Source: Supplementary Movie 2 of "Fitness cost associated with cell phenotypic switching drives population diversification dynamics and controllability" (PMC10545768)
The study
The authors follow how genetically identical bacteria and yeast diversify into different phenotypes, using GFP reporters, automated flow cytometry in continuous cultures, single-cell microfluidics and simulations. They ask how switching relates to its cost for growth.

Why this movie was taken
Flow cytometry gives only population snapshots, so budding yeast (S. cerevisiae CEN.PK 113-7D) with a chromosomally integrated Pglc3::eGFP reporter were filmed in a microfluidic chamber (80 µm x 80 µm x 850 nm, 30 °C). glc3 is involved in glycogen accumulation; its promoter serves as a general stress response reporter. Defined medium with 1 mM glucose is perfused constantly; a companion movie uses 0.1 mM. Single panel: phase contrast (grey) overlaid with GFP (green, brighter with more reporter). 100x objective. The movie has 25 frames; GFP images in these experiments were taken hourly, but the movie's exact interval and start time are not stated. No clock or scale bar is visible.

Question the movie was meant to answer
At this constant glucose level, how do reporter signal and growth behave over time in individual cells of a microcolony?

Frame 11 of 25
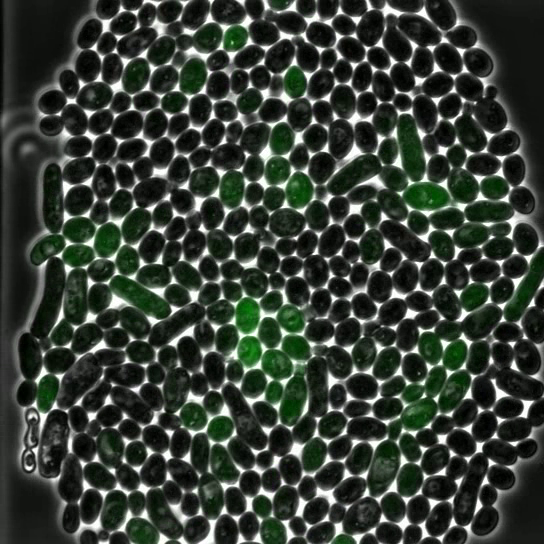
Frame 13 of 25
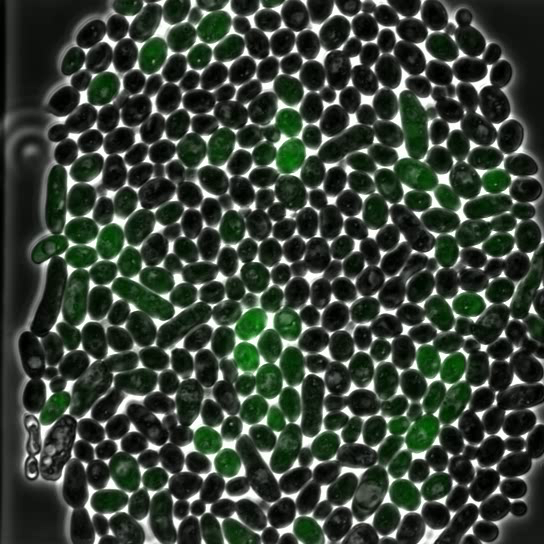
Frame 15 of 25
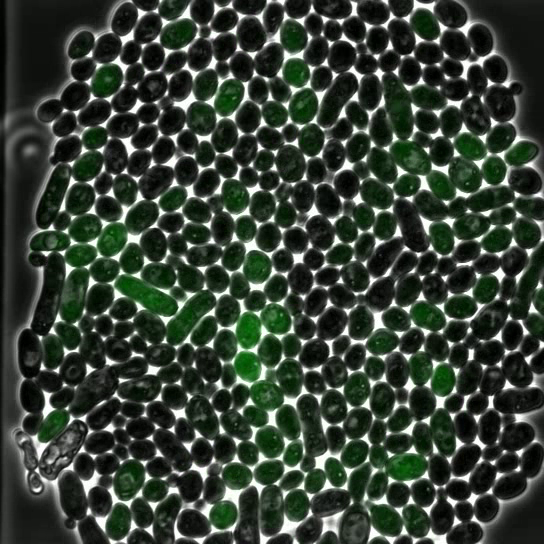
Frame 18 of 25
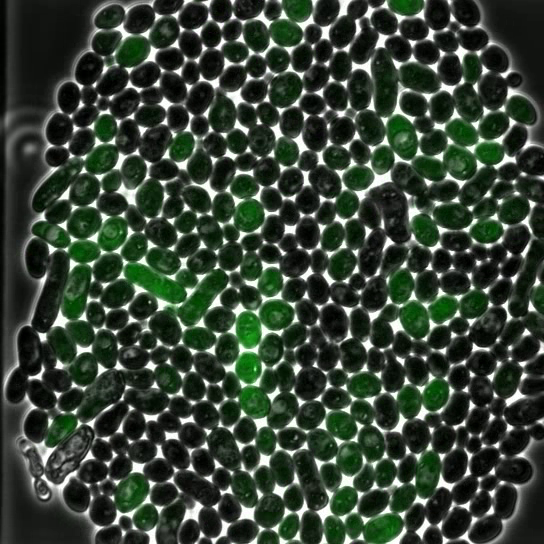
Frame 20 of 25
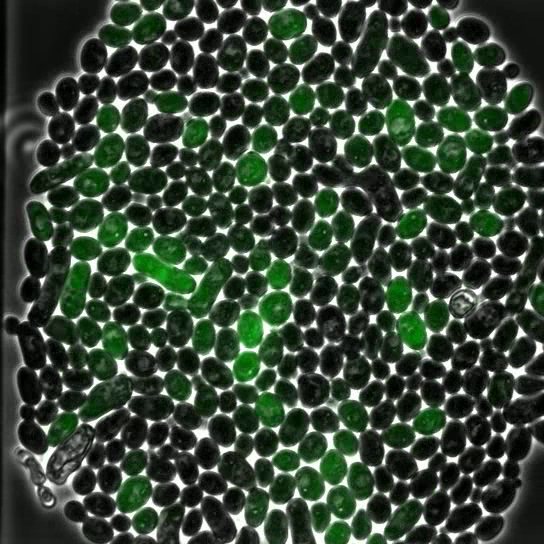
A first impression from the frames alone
An interior sector stays uninduced while cells touching it are strongly lit, with a boundary about one cell wide. Frames: from about frame 10 to the end, the crowded cells right and lower right of the central pair stay nearly reporter-free. The pair and, by frames 22-25, a lit patch of small cells below it directly abut this sector. The sector is not at the rim and its cells keep being added to and displaced. Knowledge: small nutrients diffuse between touching cells, so a glucose gradient should be smooth over several cell diameters. Inference: a sharp lit/dark edge deep inside suggests inherited state (lineage memory of an OFF state as well as of ON, or carried-over eGFP) rather than distance from the perfused edge. The notes stress that the interior lights up; this is an interior exception.

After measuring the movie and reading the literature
A dark patch that later lights up
Deep in one crowded yeast microcolony, a small group of cells stays dark for much of the movie while others light up, but it begins about three cells from the brightest pair and is about as lit as the rest of the interior by the last frame.

The first reader saw a lastingly dark sector inside the colony, touching strongly lit cells across a one-cell edge, and inferred inherited state, possibly memory of being OFF. The deciding test, kin against non-kin across the edge, cannot be run on these frames, so inheritance stays untested.

Seen: one dark interior patch. Three to six cells right of the bright pair, at similar depth, median reporter is 3-9 in frames 10-22 against 78-108 in the pair. The darkest disc among deep cells lies there in 12 of 13 of those frames. It is darker than a null with fitted neighbour correlation in 5 of 13, which counts against a pure chance cluster; frames are not independent and the zone was chosen after the fact.

The sharp edge does not hold. Of cells next to the pair on its right, 11 of 11 are lit, and 11 of 13 on its left. On the right, reporter falls over about three cells: ring medians 30, 26, 7.5.

Permanence does not hold. Followed with tissue flow, the patch is 0% lit at frame 10, 27% at 22, 48% at 23 and 60% at 25, when other deep cells are 65% lit. Of two dark cells followed by hand, one turned on and one stayed dark to frame 24. The lower-right part was lit in frames 12-21; what is dark there later lies nearer the rim and joins the dark margin.

The reader was right that depth predicts poorly: 4-22% of variance. Movie 3, with imposed glucose switching, gives 41%, with no adjacent pair over three-fold apart, bright outliers removed, against 11% of pairs in Movie 2. The measurement can therefore find a position-led pattern.

OFF memory is not shown. Cells keep their level over several frames, so persistence plus individual switching may suffice. Dark patch cells switched in 3 of 41 windows against 15 of 89 elsewhere (p 0.18); non-overlapping sets disagree (p 1.0 and 0.03). Slightly faster local growth may contribute.

The paper reports stochastic switching in this movie; the figures opened show no spatial analysis. Lineage persistence of a yeast stress reporter, with changes both ways, is known for Tsl1 (PMC3348152). I judge this an ordinary transient cluster, about 65% likely, with a short-lived shared OFF bias possible at roughly 10-15%.

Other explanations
1. Shared or inherited OFF bias in a lineage. For: patch darker than the fitted null in 5 of 13 frames; 0/16 vs 7/26 switching in one of two window sets. Against: 2/12 vs 5/34 in the other set; convergence by frame 25; faster mean rise in the patch (0.43 vs 0.18 log units per three frames). Kinship untested. About 15%. A durable OFF memory lasting the whole movie is contradicted.

2. Position only (rim distance or glucose gradient). For: reporter rises weakly with depth; late lower-right dark cells are near the rim. Against: same depth as the pair; Movie 3 shows what a position-led pattern gives. About 5% for the interior patch; likely for the late lower-right part. Feeding channels are not visible, so true distance from medium is unknown.

3. Faster local growth diluting reporter. Area expansion in the patch zone vs pair zone 0.052 vs 0.042 per frame (frames 10-17) and 0.039 vs 0.030 (18-24), SEM about 0.005, from one smooth fit with non-independent boxes; equal (0.065) in frames 1-9. About 10% as sole cause; may contribute to the main explanation.

4. Display, focus or bleaching artefact: under 5%. Lit and dark cells lie side by side in one plane, no repeated frames, no saturated green found in cells.

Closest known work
Nearest: PMC3348152 (Levy 2012, passages opened). Same: a yeast stress-linked GFP reporter (Tsl1) whose level tends to persist within a lineage but can change either way. Differs: separate microcolonies with known founders, no crowded monolayer. Left as new: only that a dark interior cluster in one glc3 colony was somewhat darker than neighbour correlation predicts in 5 of 13 frames.

PMC6624017 (eLife 2019, passages opened): yeast monolayers fed from one side form glucose-linked expression landscapes. Differs: position-led, 800 um chambers; reference for rival 2.

PMC10545768 (source, opened): stochastic switching in this movie.

PMC12642563, PMC13622002 (abstracts only): heritable or two-state arrester/recoverer yeast; different trigger and reporter.

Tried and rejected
First segmentation merged touching cells and was replaced (then 7). Reporter-aware tracks inflate persistence and were not used for it; reporter-blind tracks were, but these break quickly: of 13 dark patch cells at frame 18 only 1 reaches frame 25, and of 12 at frame 16 none does. The hand-set correlated null (p 0.006, 0.10, 0.24, 0.14, 0.004, 0.63 at frames 10, 13, 16, 19, 22, 25) was replaced by a fitted one for all frames; its fitted amplitude sits at the upper bound (1.0) in most frames. Lineage assignment was not attempted. Patch limits were chosen after seeing the movie. Rim depth is noisy at the lower edge. Divergence in the 'top' box goes negative, probably an edge effect, so growth comparisons are weak. Cell size explains little (rank r 0.12-0.21).

